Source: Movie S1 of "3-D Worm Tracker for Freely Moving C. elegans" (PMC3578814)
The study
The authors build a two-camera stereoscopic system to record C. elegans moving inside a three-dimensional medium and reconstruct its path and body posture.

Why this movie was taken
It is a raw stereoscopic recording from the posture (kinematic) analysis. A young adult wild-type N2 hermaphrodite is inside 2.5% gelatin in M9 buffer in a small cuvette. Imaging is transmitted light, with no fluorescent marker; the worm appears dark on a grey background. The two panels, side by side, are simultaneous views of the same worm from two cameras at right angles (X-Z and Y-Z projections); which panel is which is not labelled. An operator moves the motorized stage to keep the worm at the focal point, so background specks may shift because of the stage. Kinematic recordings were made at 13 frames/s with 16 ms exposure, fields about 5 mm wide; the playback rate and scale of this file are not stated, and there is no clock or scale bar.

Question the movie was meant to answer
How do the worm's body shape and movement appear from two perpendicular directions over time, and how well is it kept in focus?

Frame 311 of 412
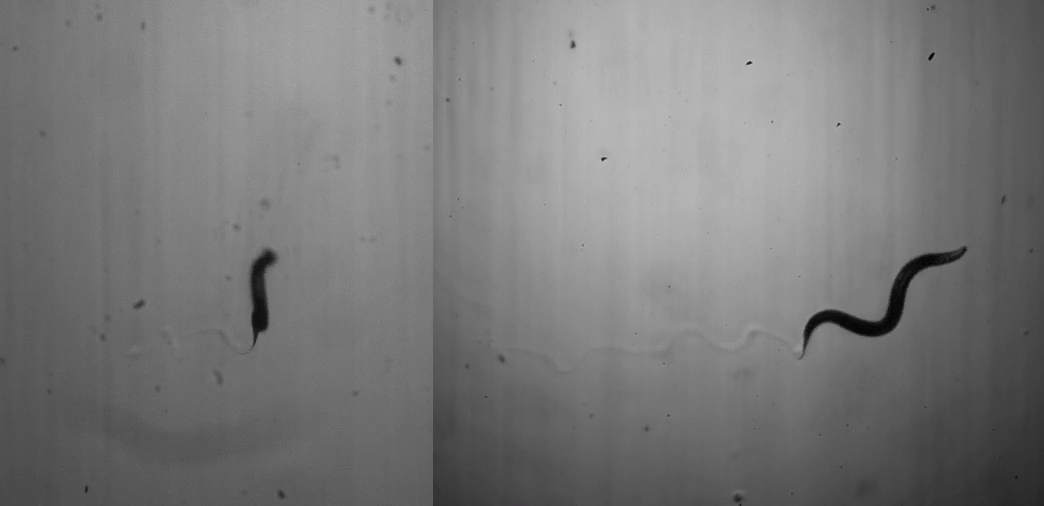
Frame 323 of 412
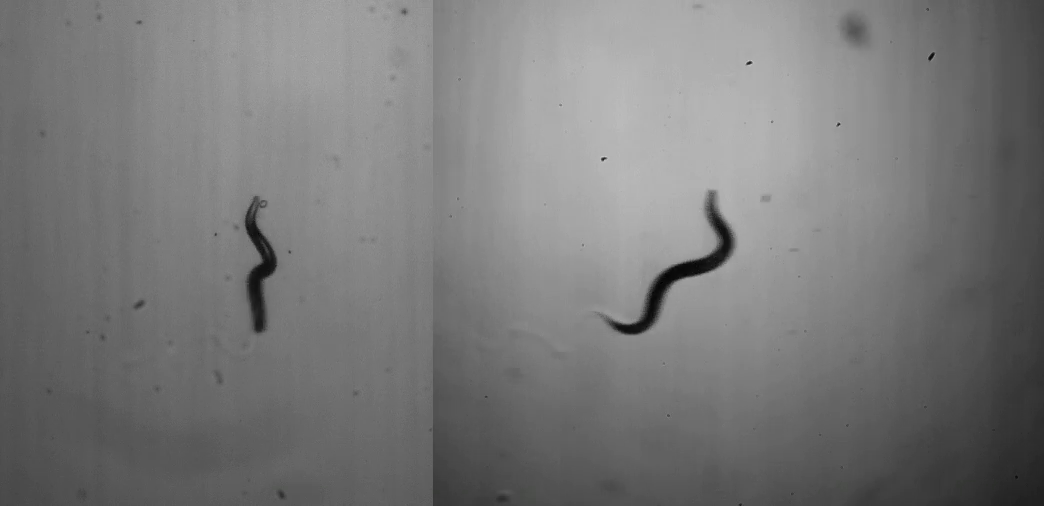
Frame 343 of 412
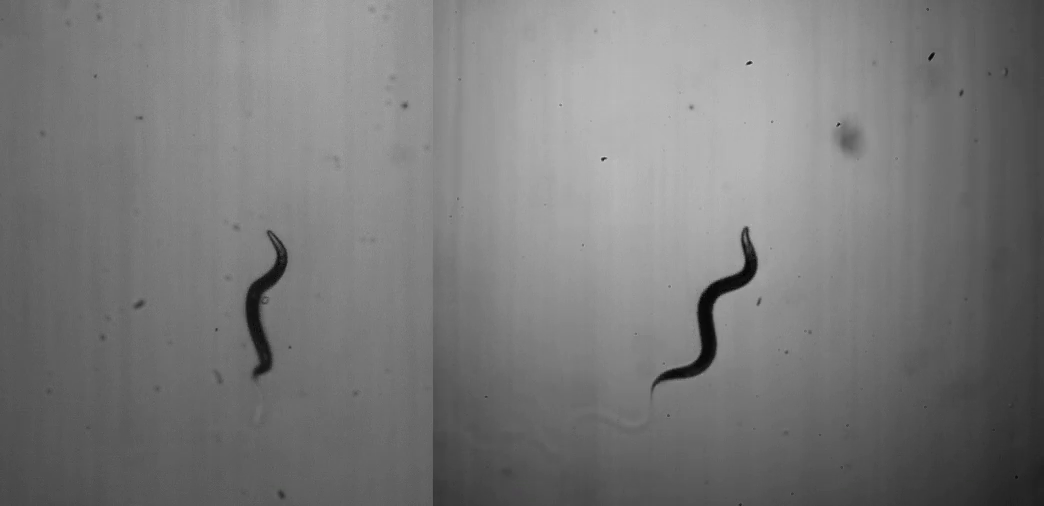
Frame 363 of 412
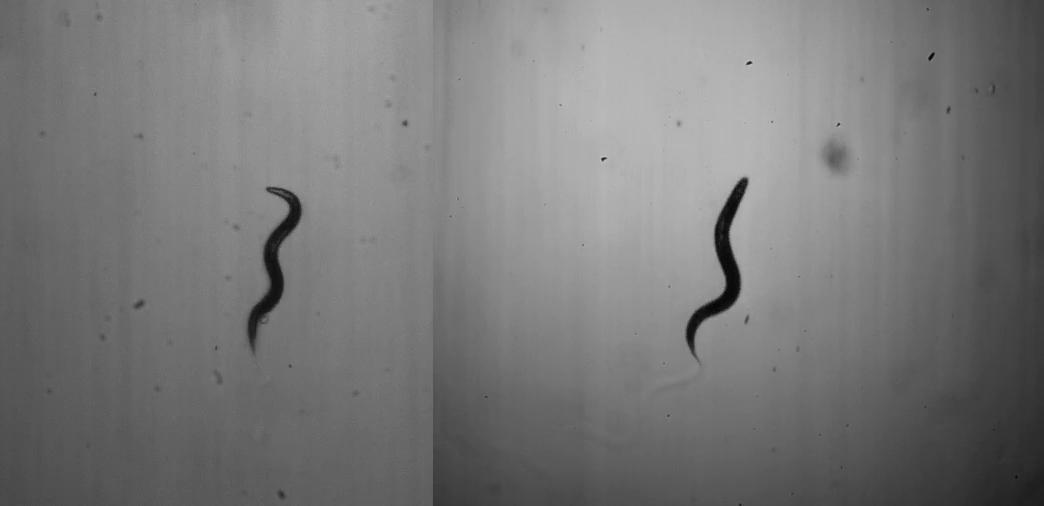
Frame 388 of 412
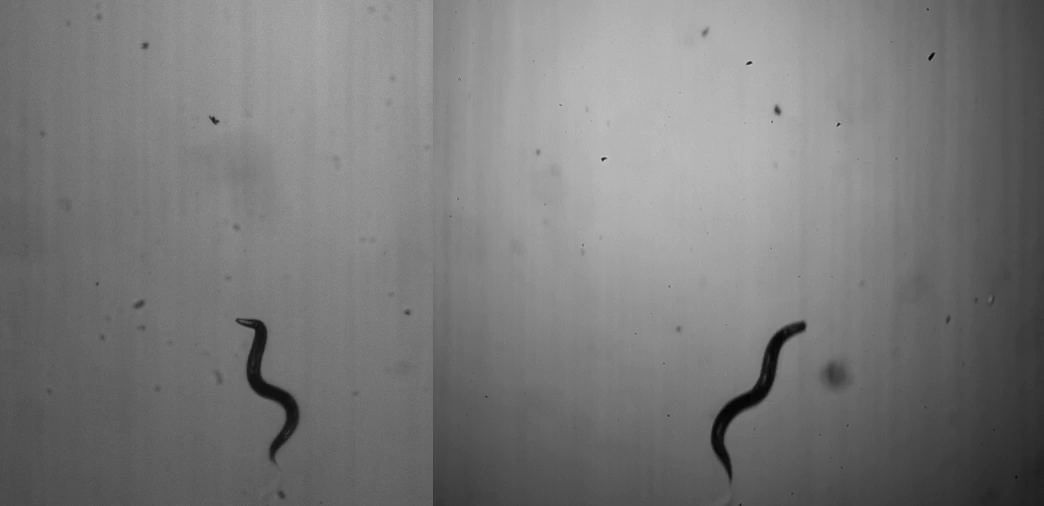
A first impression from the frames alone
The bending plane may step round the travel axis in one direction, about half a turn in roughly four undulations. Ordering the plane from the two views gives a one-way sequence. At 306–311 the wave is strong in the right view and almost absent in the left. At 318–343 the bends point the same way in both views. At 363–365 the newest bend is strong in the left and weak in the right. At 376–400 the bends point opposite ways at matching heights. At 412 the new hook is strong in the right and only a knob in the left. This reads as about 0, 45, 90, 135 and 180 degrees. The notes called the 363–388 turn an isolated reorientation and doubted a steady corkscrew because the left–right lag reversed. Lag describes how circular each bend is, so it does not exclude a slow precession of a nearly flat wave. The cause could be a gradual body roll or a small, sustained left–right bias in head-muscle quadrants. Sampling is about one view per undulation, and the plane is defined only modulo 180 degrees. The 306 plane came after a change the other way (282 to 306), so the drift is not movie-wide.

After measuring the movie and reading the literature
Burrowing worm rolls as its bending plane turns
In one worm climbing through clear gelatin, the plane of the body wave turned one way by about 150-165 degrees over ten half-waves, mostly in one burst, and a pale patch inside the body moved from one camera view to the other, suggesting that the worm rolled.

A worm on agar bends in the plane of the surface. In gelatin that plane is free to turn. The first reader proposed that it turned steadily, by half a turn, while the worm climbed.

First, what speaks against this. The turn is not steady and the body plane does not complete a half turn. A one-way run of ten steps is also not rare: after correction for choosing the window, random-sign turning produces one as consistent in 20% of cases. Just before the window the plane moved the other way in the track frame.

What is seen, in one worm: two 3-D reconstructions show that each bend keeps its direction as it travels backward. From frame 298 to 412 that direction shifts by -150 degrees, or -166 when the curving path is corrected for; 9 of 10 corrected steps have the same sign. Most of the change is a burst of about 93 degrees in three half-waves, between two steadier stretches, when the body is strongly non-planar.

Does the body roll, or only bend differently? A pale patch at 22-43% of body length is visible in the left view before the burst and in the right view after it. Its brightness depends on the bending plane, with peaks about 75-85 degrees apart in the two right-angle cameras, and the relation fitted late in the movie predicts the earlier frames (r = 0.43-0.44). Other body regions do not. This supports a roll of the trunk with the plane. It is not proof: held-out 12-frame blocks are not significant alone (P = 0.16 and 0.24), the patch is unidentified, and both cameras see it best when the wave is edge-on.

The cause is untested. A roll led by the head during steering fits, because direction is set at the head. Over the whole movie 24 of 35 steps share one sign, but shuffle tests and the part before frame 300 do not establish handedness. Movie S3, the one other raw movie, has a hold and a swing, and also a shift of opposite sign.

The authors plotted this event in Fig. S2D, with the same plateau, burst and plateau, without describing the turn; Fig. 4A describes a similar case. The nearest paper opened, PMC6040744, measured a rolling frequency in swimming worms. What remains is one more case, in gel and in a burst, with an internal patch that follows the plane.

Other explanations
1. Steady one-way roll with fixed handedness, 15%. For: whole movie 24 of 35 steps negative, -370 degrees lab and -403 track frame, sign-flip p = 0.016 and 0.037; with doubtful stretches removed after the fact 20 of 26 negative, p = 0.004 and 0.008. Against: shuffle p = 0.13-0.16; frames before 300 alone p = 0.12 and 0.19; plateaus; the opposite run before 309 in the track frame; opposite shift in S3; steps up to 74 degrees near 158-199 leave the modulo-180 unwrapping uncertain.

2. The trunk bends sideways without rolling, 7%. For: roll is inferred from a patch of unknown identity. Against: the patch follows the plane at the two cameras' right-angle offset (84 against 158 degrees); a trunk restricted to dorsoventral bending is stated in PMC4424945.

3. Reconstruction or viewing artefact, including holonomy of a curved path, 3%. Against: two methods agree to about 10 degrees; the authors' own plot shows the same change; the track frame gives a larger angle.

Chance is not a separate cause: random-sign rolling explains the one-way run adequately and is included in the best explanation.

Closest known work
PMC6040744 (opened in part; 2018 light-field 3-D tracking) is nearest among those opened: in a wild-type worm swimming in buffer the plane of oscillation reorients, fitted by a rose curve with k = 8.5 +/- 0.3, called a 'rolling frequency'. Same: a wave plane that turns about the long axis. Differs: liquid; here gelatin, 15-17 degrees per half-wave on average in the window (about one turn per 11-12 undulations), in a burst.

PMC4424945 (opened in part; same group, 2015): in gelatin, non-planar posture correlates with curving (r = 0.28); head muscles implicated, though mutants with feeble heads are more non-planar, which speaks against a simple head-only cause. No azimuth or roll in the passages read.

PMC3578814 (source): plots this event in Fig. S2D.

A PNAS 2018 paper on roll manoeuvres of C. elegans in 3-D media is recalled only; two searches did not find it. It may already cover this case.

Left as new: a description of the burst in this movie and an internal patch that follows the plane.

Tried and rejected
Whole-body plane alone jumps from 64 to 164 degrees at frames 364-368 and cannot give direction. Matching by height leaves about 2 px error before about frame 330 and was replaced by silhouette fitting. The low sign-flip p of the window (0.004) is rejected as evidence of bias after window correction (0.20). A simple cross-body brightness asymmetry was small and did not give a clean marker. Fixed handedness is not established. Sense of rotation was not taken from rendered movies. Absolute left or right screw is not claimed because camera orientation is unlabelled. Not possible here: many worms, a known ventral marker, separation of head steering from gel forces.

